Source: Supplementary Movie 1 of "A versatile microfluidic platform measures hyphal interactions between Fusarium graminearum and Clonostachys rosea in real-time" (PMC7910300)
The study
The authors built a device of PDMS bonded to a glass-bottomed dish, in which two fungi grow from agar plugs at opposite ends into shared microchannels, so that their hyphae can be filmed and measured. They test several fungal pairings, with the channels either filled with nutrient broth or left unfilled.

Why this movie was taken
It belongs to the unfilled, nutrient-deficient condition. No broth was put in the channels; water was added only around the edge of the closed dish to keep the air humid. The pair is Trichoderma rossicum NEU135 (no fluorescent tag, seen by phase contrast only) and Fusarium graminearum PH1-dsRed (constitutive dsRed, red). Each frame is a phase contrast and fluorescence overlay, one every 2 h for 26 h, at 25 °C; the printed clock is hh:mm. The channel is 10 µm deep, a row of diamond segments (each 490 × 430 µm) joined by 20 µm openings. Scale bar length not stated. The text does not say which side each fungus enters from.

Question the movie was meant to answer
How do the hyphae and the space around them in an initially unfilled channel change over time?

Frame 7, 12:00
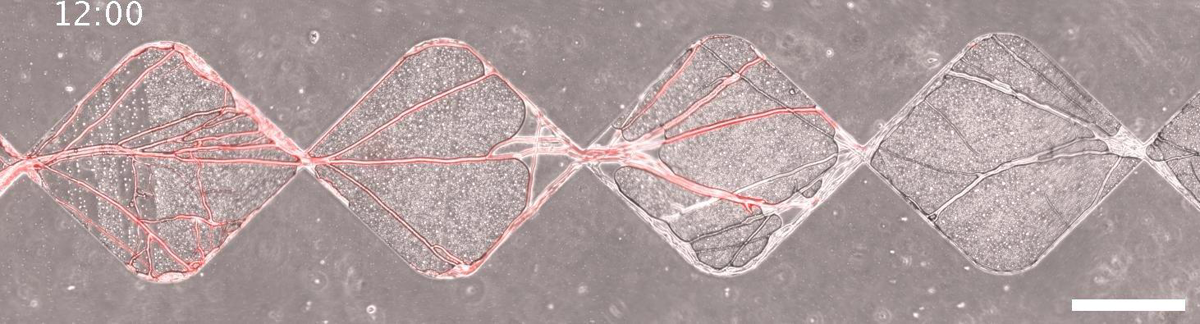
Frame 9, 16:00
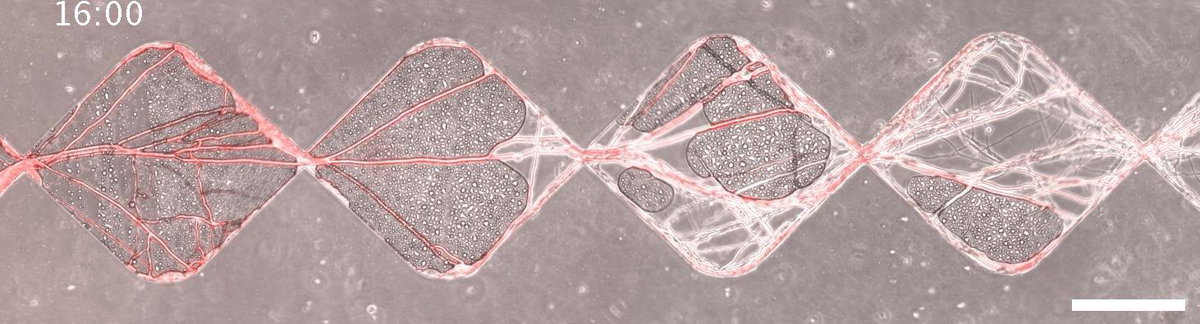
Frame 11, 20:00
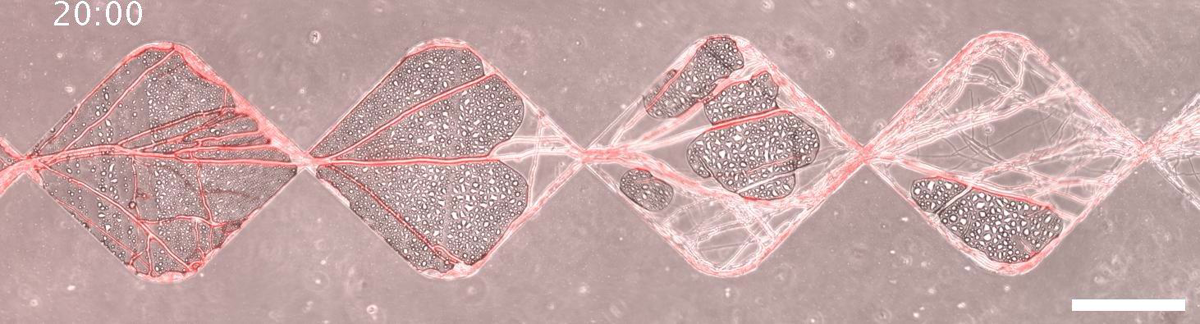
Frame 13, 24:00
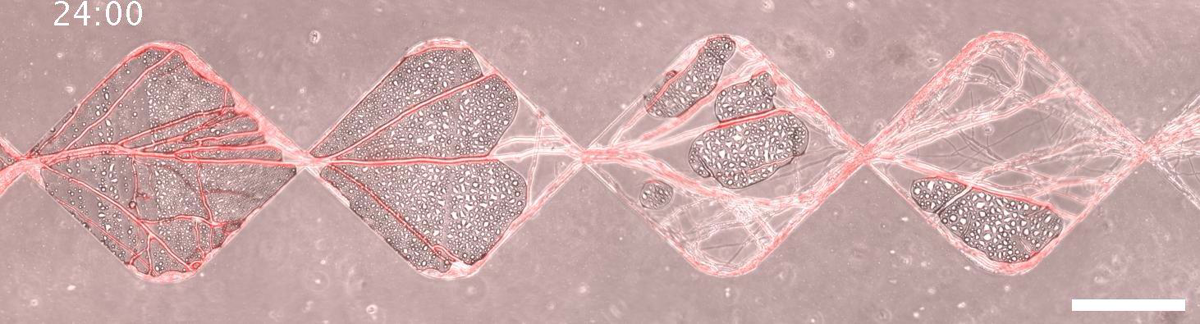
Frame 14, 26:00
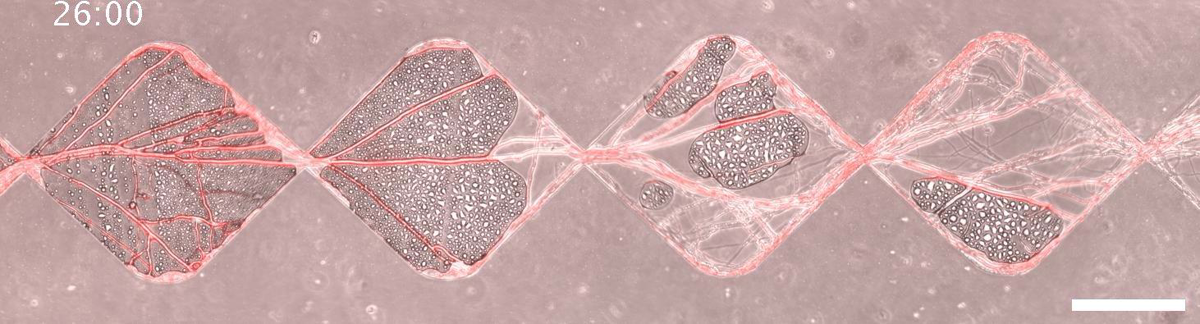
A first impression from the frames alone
Submerged, mostly unlabelled hyphae lose phase contrast after the flood while keeping their positions. Seen: at 14:00-16:00 the strands in the new liquid are bright with crisp edges. From about 18:00-20:00 they become dull, broken-edged and grainy, and by 26:00 many are barely distinguishable. Menisci and droplets in the same frames stay sharp, so loss of focus alone is unlikely. Established: hyphal phase contrast depends on the refractive index difference between cytoplasm and surroundings, and it falls when hyphae vacuolate, empty or lyse. Inference: Trichoderma may be vacuolating, withdrawing cytoplasm or autolysing after the initial rush, perhaps through starvation or damage from Fusarium. Solute leaking into the liquid, or display scaling as the red background rises, could mimic this. The earlier notes recorded unchanged routes but not this fading, which bears on who is still alive.

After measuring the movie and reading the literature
Flooded hyphae fade on Trichoderma's side
Hours after liquid and Fusarium enter the chambers on Trichoderma's side, about three quarters of the bright submerged patches there fade more than the picture as a whole, but a labelled fungus in a sister movie fades in the same way while keeping its fluorescent protein, so fading does not show that hyphae are dying.

What could not be tested comes first: there is no raw phase channel, no viability or vacuole dye, no tagged Trichoderma and no time-lapse of Trichoderma alone. Cause and survival are therefore open.

Liquid fills the lower third chamber and most of the fourth, on Trichoderma's side, by 14:00-16:00. The first reader saw submerged, mostly untagged hyphae then lose phase contrast. Part of that is the picture: debris outside the chambers loses a quarter of its contrast between 16:00 and 26:00, evenly across spatial scales, as grey-scale compression or a veil would do.

The rest is in the hyphae or their immediate surroundings. After local correction, 162 of 216 bright submerged tiles in these two areas fall below three quarters of their 18:00 brightness, against 0 of 22 at the Fusarium-side end of chamber 2, which flooded earlier. The contrast survives brightness matching (0.61 against 0.97). Among eight hand-picked strands, five lose more than a quarter of their profile range, a sixth flips from bright to dark and two persist.

Several results narrow the claim. Only two of the eight become thin dark lines after hours bright in liquid. Most drops cluster within four hours, so a shared regional cause is possible. Red-bearing tiles fade as much as untagged ones, with no steady relation to red. The rightmost segment, with the oldest Trichoderma, fades less. Granularity hardly rises.

Loss of optical thickness by vacuolation or withdrawal of cytoplasm is the likeliest cause, at about 50%. It is inferred. A change of hyphal depth or of the liquid remains possible.

Movie 2 argues against reading this as death. In GFP-tagged Fusarium in broth, 152 of 179 bright tiles fade within 200 minutes, and 148 of those keep their GFP, before the heaviest overgrowth by C. rosea. Fig. 3d shows this at high magnification, described only as septa formation. The effect is thus not particular to Trichoderma or to unfilled channels.

The passages read report liquid films and Trichoderma's growth arrest but not fading, although Fig. 2f appears to show it between 48 and 72 h. Trichoderma alone still has bright flooded strands at 72 h, at one time point. Vacuole-filled older hyphae and starvation recycling are known from Aspergillus (PMC3004950). I judge this a real, modest and probably ordinary effect, seen in one field of one pairing.

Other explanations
1. Display scaling, veil or red bleed only. For: debris falls to 0.75. Against: C2 at matched brightness keeps 0.97 vs 0.61. Accounts for about a quarter of the apparent fading; as the whole cause 5%.
2. Global defocus. Against: loss is flat across scales. 3%.
3. Hyphae shifting in depth within the 10 µm channel. For: strand A narrows and lies about 2 px from its old band centre. Against: C, F and K dim in place. 15% as main cause.
4. Shared regional change in the liquid (solutes, osmotic state). For: drops cluster in frames 11-12, C3 low slightly ahead of C4 and the edge segment. Against: A goes dark while C in the same pool stays bright-edged; D and H barely change. 15%. An osmotic trigger would still act through the hyphae.
5. Retained air or film sheath lost hours after flooding. For: Q goes dark as its pocket retreats. Against: A and B show no dark meniscus outline while bright in liquid. 7%.
6. Fusarium damage as a contributing cause (can coexist with the best explanation). For: onset at 18-22 h follows Fusarium's arrival at 12-16 h; red-rich tiles fade most (0.52). Against: the relation with red is not monotonic (0.63, 0.69, 0.52), no Trichoderma-only time-lapse, and Fusarium fades in Movie 2. Supp Fig 7a shows Trichoderma alone still with bright flooded strands at 72 h, of unknown age. About 15-20%.

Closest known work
Nearest: PMC7910300 (source; passages and figures opened). Same device and pairing; Fig. 2f appears to show the same fading, and Fig. 3d shows dulling with GFP kept in Fusarium, both without comment. Left as new: only the measurement, after gain correction, and the warning that phase fading is not a death readout here.
PMC3004950 (opened, passages): Aspergillus oryzae basal cells with vacuoles filling nearly the whole cell and autophagy recycling contents under nutrient depletion. Same kind of process as inferred here; differs in species, use of markers and no partner fungus.
PMC12884456 (opened, passages): Aspergillus and Candida in microfluidics under antifungals; presumed vacuoles seen as refractive-index differences in DIC with a cytosolic reporter. Differs in drug cause and species.
PMC3098242 (abstract only): Ustilago leaves empty, collapsed hyphal sections behind.
PMC12295510 (abstract only): Trichoderma vs F. graminearum on plates; no hyphal fading in the abstract.

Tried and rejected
Drift: shifts after frame 8 are at most about 0.5 px. Global defocus: rejected. Display compression as the full cause: rejected by C2 at matched brightness with local gain. Bulk solute change as the only cause: weakened by A, C, D and H, but clustered timing keeps it open. Strictly hypha-by-hypha timing: not upheld as a general claim; it rests on A and B. Restriction to untagged strands: not upheld. R-G is unreliable on the brightest strands because red saturates. Granularity as a vacuolation measure: inconclusive. Oldest hyphae fading most: not supported (edge segment 0.82, 20 tiles at the image border).

